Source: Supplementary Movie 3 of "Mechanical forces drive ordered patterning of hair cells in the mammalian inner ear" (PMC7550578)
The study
The authors ask how hair cells and supporting cells in the mouse organ of Corti, the hearing organ, become arranged in a regular pattern. They film living cochlear explants, measure fixed cochleae and build mechanical models of the tissue.

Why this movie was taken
It is a close-up of the living, untreated tissue, used to look at the behaviour of individual cells at an early stage. The explant is from an embryonic day 15.5 mouse expressing ZO1-EGFP (green), which labels tight junctions and so outlines the cells at their apical surface. It was filmed on an Airyscan confocal microscope; each frame is a maximum projection of a z-stack. There is one panel. Two red and two blue dots, added by the authors, mark two pairs of cells to follow; the colours are not said to indicate cell type. The printed clock (h:m) runs from 00:00 to 03:00 over 13 frames, so about 15 min apart if evenly spaced. Scale bar 5 µm, as given for the matching figure.

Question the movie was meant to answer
What happens, if anything, to the shapes, positions and contacts of the four marked cells over time?

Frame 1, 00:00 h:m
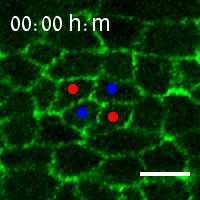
The sensory epithelium of the embryonic organ of Corti is a sheet in which future hair cells and supporting cells meet at their apical surfaces through a continuous belt of junctions. ZO1, a scaffold protein of tight junctions, links their membrane proteins to actin, so ZO1-EGFP traces each cell's apical outline but does not reveal its identity. In other epithelia, actomyosin tension and cadherin adhesion set the length of each contact, and cells can swap neighbours when one contact shrinks to a point and a new one grows between different cells. At E15.5 hair cell differentiation is just beginning in the mouse, and the regular mosaic of the mature organ is still to form. The movie asks whether the four marked cells keep their contacts or remodel them.

At the start the packing is irregular: apices range from small and compact to broad and elongated, and ZO1 is uneven, concentrated at some vertices and edges. The four marked cells form a tight cluster. The two blue-marked cells touch through a short, oblique junction, about 1.5 µm long, which keeps the two red-marked cells apart. So short a contact could be a candidate for neighbour exchange, but one frame cannot show whether it is shrinking, growing or stable.

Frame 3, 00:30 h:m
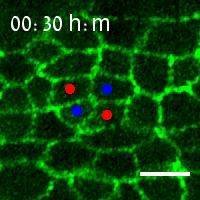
The two blue-marked cells are losing their shared contact, as expected if the cluster is moving toward a neighbour exchange. Their oblique junction, about 1.5 µm long at the start, has shortened to about 0.9 µm by 00:15 and to about 0.6 to 0.8 µm at 00:30, where it is a compact, still oblique ZO1-rich bar. All four cells now nearly meet at one point, but the bar still separates the two red-marked cells, so the exchange is not complete. The loss looks progressive, though the second step is near the reading error.

In other epithelia, actomyosin pulls such a contact closed while its membrane and adhesion proteins are removed. That is probable here, but ZO1 does not report tension, and the bar's brightness may simply reflect converging junctions. The cells around the cluster largely keep their arrangement, so the remodelling looks local. A contact this short could still lengthen again.

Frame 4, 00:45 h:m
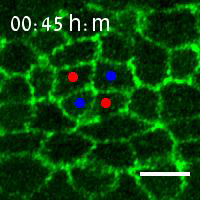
The neighbour exchange has stalled rather than resolved: the two blue-marked cells still share a very short contact. ZO1 is concentrated in an oblique bar about 0.6 to 0.8 µm long at the centre of the cluster, in the same orientation and of about the same length as 15 minutes ago, so it still separates the red-marked cells. A new red–red contact would have to grow across that direction, and none is visible.

A pause like this is probably a balance between actomyosin pulling on the short contact and adhesion and neighbouring junctions resisting it, though ZO1 shows neither force. Most surrounding cells shift by about 1 µm in the same general direction as the marked four, so that movement is largely shared tissue motion or drift. The rows beyond the lower blue-marked cell also slip sideways relative to the cluster, by about 0.3 µm along the sheet. Just beyond the upper red-marked cell, a bright vertex now looks like a ring about 1 µm across. It could be a tiny apex or a remodelling vertex; one frame cannot tell.

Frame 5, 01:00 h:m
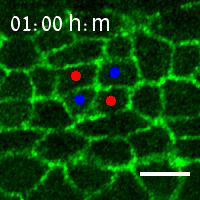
The four marked cells have now reached the midpoint of a neighbour exchange: the short contact between the two blue-marked cells has closed to a point, as far as this image can resolve. The oblique ZO1 bar of the last frame has become a single compact spot, less than about 1 µm across, where all four cell borders converge almost as a cross. No junction yet joins the two red-marked cells, so this is a four-way vertex, and it could still resolve either way. The stall seen at 00:45 was therefore a pause.

Actomyosin pulling probably closed the last of the contact, and new adhesion would have to form before a red–red junction could grow. The upper blue-marked cell's outer border also looks thinner and straighter, perhaps a local change in ZO1 or tension, though a shift in focus could contribute. The small ring near the upper red-marked cell is no longer distinct, favouring a transient vertex shape or a tiny apex that closed.

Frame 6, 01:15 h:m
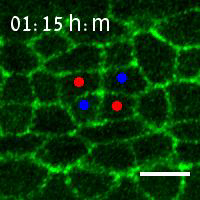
The four marked cells are held at the four-way vertex: their borders still converge on one compact ZO1-rich spot, less than about 1 µm across, and neither a red–red nor a blue–blue junction can be resolved. The configuration has now lasted two frames, so this is not a vertex that resolves within minutes of forming, although a contact shorter than the resolution could be hidden in the spot. In other epithelia, leaving such a vertex requires new adhesion and membrane, plus forces that extend the new contact. Slow progress at that step is a probable explanation here, but ZO1 alone cannot show it.

The cluster and its neighbours have moved together by roughly half a micrometre, again mostly shared motion or drift. ZO1 looks weaker along many borders at once, which suggests a focus change or bleaching rather than junction loss. The upper blue-marked cell's outer border is now more oblique, so its straightness at 01:00 was not a lasting sign of tension.

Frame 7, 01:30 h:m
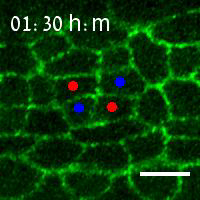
The four marked cells appear to be leaving the four-way vertex in the direction of exchange, with a first, tentative contact between the two red-marked cells. The single ZO1 spot has become slightly stepped: the borders on either side of the upper blue-marked cell meet at one point, while those of the lower blue-marked cell meet a little below and to the side. The short ZO1 link between these points, perhaps 0.5 to 0.8 µm, lies across the direction of the old blue–blue contact, as a red–red junction should. The blue-marked cells also sit slightly farther apart. This is near the resolution limit, so the contact must lengthen to be convincing.

Growth probably requires new adhesion and local actomyosin forces, neither visible with ZO1. The cells around the cluster have shifted with it, so shared motion cannot explain the step, while rows beyond the lower blue-marked cell have slipped a further 0.3 to 0.5 µm along the sheet. Overall ZO1 signal has stayed at the lower level reached at 01:15, which is close to that at the start of the movie. It rose and then fell, so focus or detection explains the change better than steady bleaching.

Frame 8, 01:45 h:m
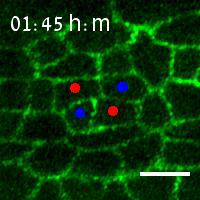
The two red-marked cells now very probably share a new contact, which strengthens the tentative reading at 01:30. The vertices bounding the two blue-marked cells have separated to roughly 1 µm, in the direction expected for a growing red–red junction. ZO1 between them is faint, so the contact is inferred mainly from the separated vertices. The new junction may still be recruiting scaffold, or it may lie slightly out of focus.

ZO1 has become concentrated in a wedge at the lower blue-marked cell's vertex, running about 1 µm along its border with the lower red-marked cell, where signal was weak before. This could be junctional material gathered as the four-way vertex split, or membranes folded together there; ZO1 cannot distinguish these.

The marked cells' spacing has hardly changed in the last 15 minutes, but since the start the centres of the blue-marked apices have drawn about 1 µm apart. The exchange therefore involves displacement of cell apices as well as remodelling of the contact between them. The cells around the cluster again shift with it, while rows beyond the lower blue-marked cell slip past by a further 0.4 µm or so. The exchange could still reverse.

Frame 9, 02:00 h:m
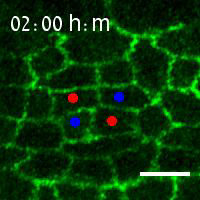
The new contact between the two red-marked cells has held but not clearly lengthened. The vertices bounding the two blue-marked cells remain separated by roughly 0.8 to 1.1 µm in the same direction, joined by faint ZO1, so a reversal has not begun. Three frames of separation make a passing flicker less likely. The ZO1 wedge has thinned to an ordinary border between the lower blue- and lower red-marked cells, so it was probably transient material or folded membrane. Slow extension may reflect resistance from adhesion and neighbouring junctions, but ZO1 cannot show this.

A second contact has closed nearby. Off the outer end of the upper blue-marked cell, the large cell above and the small one below shared a contact of about 2 µm at 01:00 and a little over 1 µm at 01:45; its two vertices have now merged into one oblique ZO1-rich spot. Because the loss ran over an hour, a focus effect alone is a poor explanation, and this could begin another exchange. The upper blue-marked cell is meanwhile lengthening toward that spot, from about 4.5 µm at 01:00 to about 5.5 µm.

The field moved together by about 1 µm, so most of the marked cells' displacement is shared motion or drift, but rows beyond the lower blue-marked cell lag by about 0.4 µm along the sheet.

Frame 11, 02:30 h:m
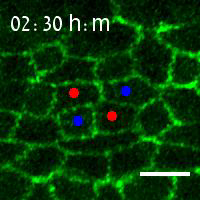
The exchange is consolidating, chiefly because the upper blue-marked cell elongates away from its old partner. Its apex now spans roughly 6 µm, up to about half a micrometre more than at 02:00, and the blue-marked cells' centres have drawn apart by about the same amount. The new red–red junction persists at roughly 1.1 to 1.5 µm, and ZO1 continues into the gap between its ends. Any lengthening since 02:00 is close to reading error, so persistence, more than growth, makes the contact convincing. New adhesion and forces from surrounding cells probably contribute, but ZO1 shows neither.

A second exchange now looks plausible at the outer end of this elongating cell. The borders there were still hard to separate at 02:15, but a junction of a little over 1 µm now divides the large cell above from the small one below, joining the upper blue-marked cell to its outer neighbour. It needs to persist. ZO1 has faded along part of the large cell's far border; redistribution or focus could explain this, so it does not establish junction loss.

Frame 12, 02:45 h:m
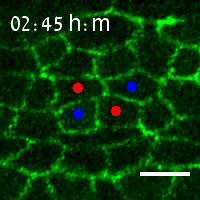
The marked cells hold their exchanged arrangement: the red–red contact persists at roughly 1 µm while the blue-marked cells stay apart. The small difference from 02:30 is within reading error, so the last interval shows stability rather than further growth. ZO1 along the new contact is still faint and its ends are brighter, perhaps because scaffold is still being recruited to the young junction.

The upper blue-marked cell is changing neighbours at both ends. At its outer end, it and its outer neighbour still share a junction, now clearer at about 1.5 µm, which keeps the large cell above from the small one below. At its inner end a third exchange has become visible. In the first 45 minutes this cell touched the cell above the upper red-marked cell through a contact of about 0.7 to 1 µm; those borders then converged nearly to a point, and they are now stepped the other way. A new contact of about 0.7 to 0.9 µm joins the upper red-marked cell to the cell above the upper blue one. It is short, so it must persist. Local remodelling therefore extends beyond the marked four.

The border between the upper blue- and lower red-marked cells is now a continuous line, which focus or ZO1 recruitment could explain. The field again moves by about half a micrometre, mostly shared motion or drift.

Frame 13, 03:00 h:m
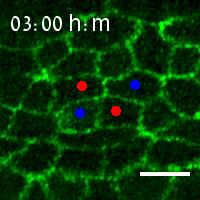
The marked cells end the movie with their neighbour exchange in place: the two red-marked cells share a junction that separates the two blue-marked cells, the reverse of the starting arrangement. The red–red contact is still only about 0.9 to 1 µm long, so it has not resolvably grown since 01:45, but ZO1 now runs more continuously along it. That fits a young junction still recruiting scaffold, although focus could contribute, since the border between the lower blue- and lower red-marked cells has become fainter and more diffuse. Contact loss took about an hour, the four-way vertex was present in two frames (at least 15 and less than 45 minutes), and the new contact reached about 1 µm within half an hour of that and then held, with no reversal seen.

Both other exchanges of the upper blue-marked cell also persist: the contact with its outer neighbour is about 1.5 to 1.7 µm, and at its inner end the upper red-marked cell keeps its new contact of about 0.7 to 1 µm with the cell above. ZO1 is again continuous along the large cell's side border, so fading there was probably not junction loss. At this stage the epithelium can evidently rearrange contacts locally. Fixed E15.5 sensory epithelium has many four-way vertices, and inhibiting myosin activation disturbs later cell organisation [PMC12419656], so actomyosin is a probable driver, which this reporter does not show.

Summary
Apical junctions hold the embryonic organ of Corti together as a continuous sheet, yet cells can change partners without opening it. At 00:00 the two blue-marked cells share a contact of about 1.5 µm that separates the red-marked cells. It shrinks to 0.6 to 0.8 µm by 00:30, pauses at 00:45 and closes into a four-way vertex by 01:00. The vertex persists at 01:15, and a tentative red–red contact appears at 01:30. This contact reaches roughly 1 µm by 01:45 and then stays near that length to 03:00. The centres of the blue-marked apices separate from about 4 to 6 µm, mostly after 01:00. The red-marked cells draw only about half a micrometre closer, within the first hour, with no clear approach afterwards.

Cell apices therefore move and change shape along with the contact. Most field motion is shared, but rows beyond the lower blue-marked cell slide past the cluster. Actomyosin tension and adhesion turnover probably drive the contact changes, but ZO1 shows neither.

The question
The marked cells exchange neighbours. The blue-marked cells begin in contact and end apart, while the red-marked cells begin apart and end sharing a junction. The upper blue-marked cell also elongates, from about 4.5 µm at 01:00 to about 6 µm from 02:15 on, and all four marked apices enlarge, by roughly a fifth to two-fifths. The movie answers the question clearly for contacts and positions: 00:00 shows the original contact, 01:00 the four-way vertex, and 02:30 and 03:00 the exchanged state. The moment of switching is less certain, because 01:30 is near the resolution limit. The cause is not answered: forces and cell identities are invisible, and one untreated cluster cannot show how common exchange is or whether it improves the pattern. Four-way vertices are common in fixed E15.5 sensory epithelium, about a third of all vertices, and fewer by E18.5 [PMC12419656], so this event is probably not exceptional.

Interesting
1. Rows on the lower blue-marked cell's side slide along the sheet, by more the farther they lie from the cluster, reaching about 4 µm over three hours. The rows holding the marked cells, and the rows above, stay together, so the shear lies beside this exchange rather than between the marked rows. I am confident of the relative movement, but not of its cause or of any effect on the exchange. Shear from lateral Hensen's cells has been proposed to refine the pattern [PMC12419656], but this field does not identify those cells. Wider-field tracking could relate local shear to exchange rate; laser cuts between rows could test dependence.

2. The upper blue-marked cell takes part in three exchanges. At its outer end it inserts between two neighbours whose contact of about 2 µm shrinks after 01:00 and is replaced by 02:30. At its inner end it loses the cell above the upper red-marked cell, and by 02:45 the upper red-marked cell instead touches the cell above the upper blue one. Exchanges may be coupled through one elongating cell. I am confident of the outer exchange, moderately so of the short inner one, and coupling is a guess. Compare exchange timing in adjacent cells with randomised controls.

3. The four-way vertex lingers for at least 15 and less than 45 minutes, and the new contact then stops near 1 µm with faint ZO1. Building a new junction may limit the rate, with scaffold arriving late; alternatively, the contact may simply fluctuate, as in the fly notum, where exchanges follow random changes in junction length and often reverse [PMC5703647]. My confidence is low because focus varies. Longer, faster imaging with a membrane marker, E-cadherin and myosin reporters could test this.

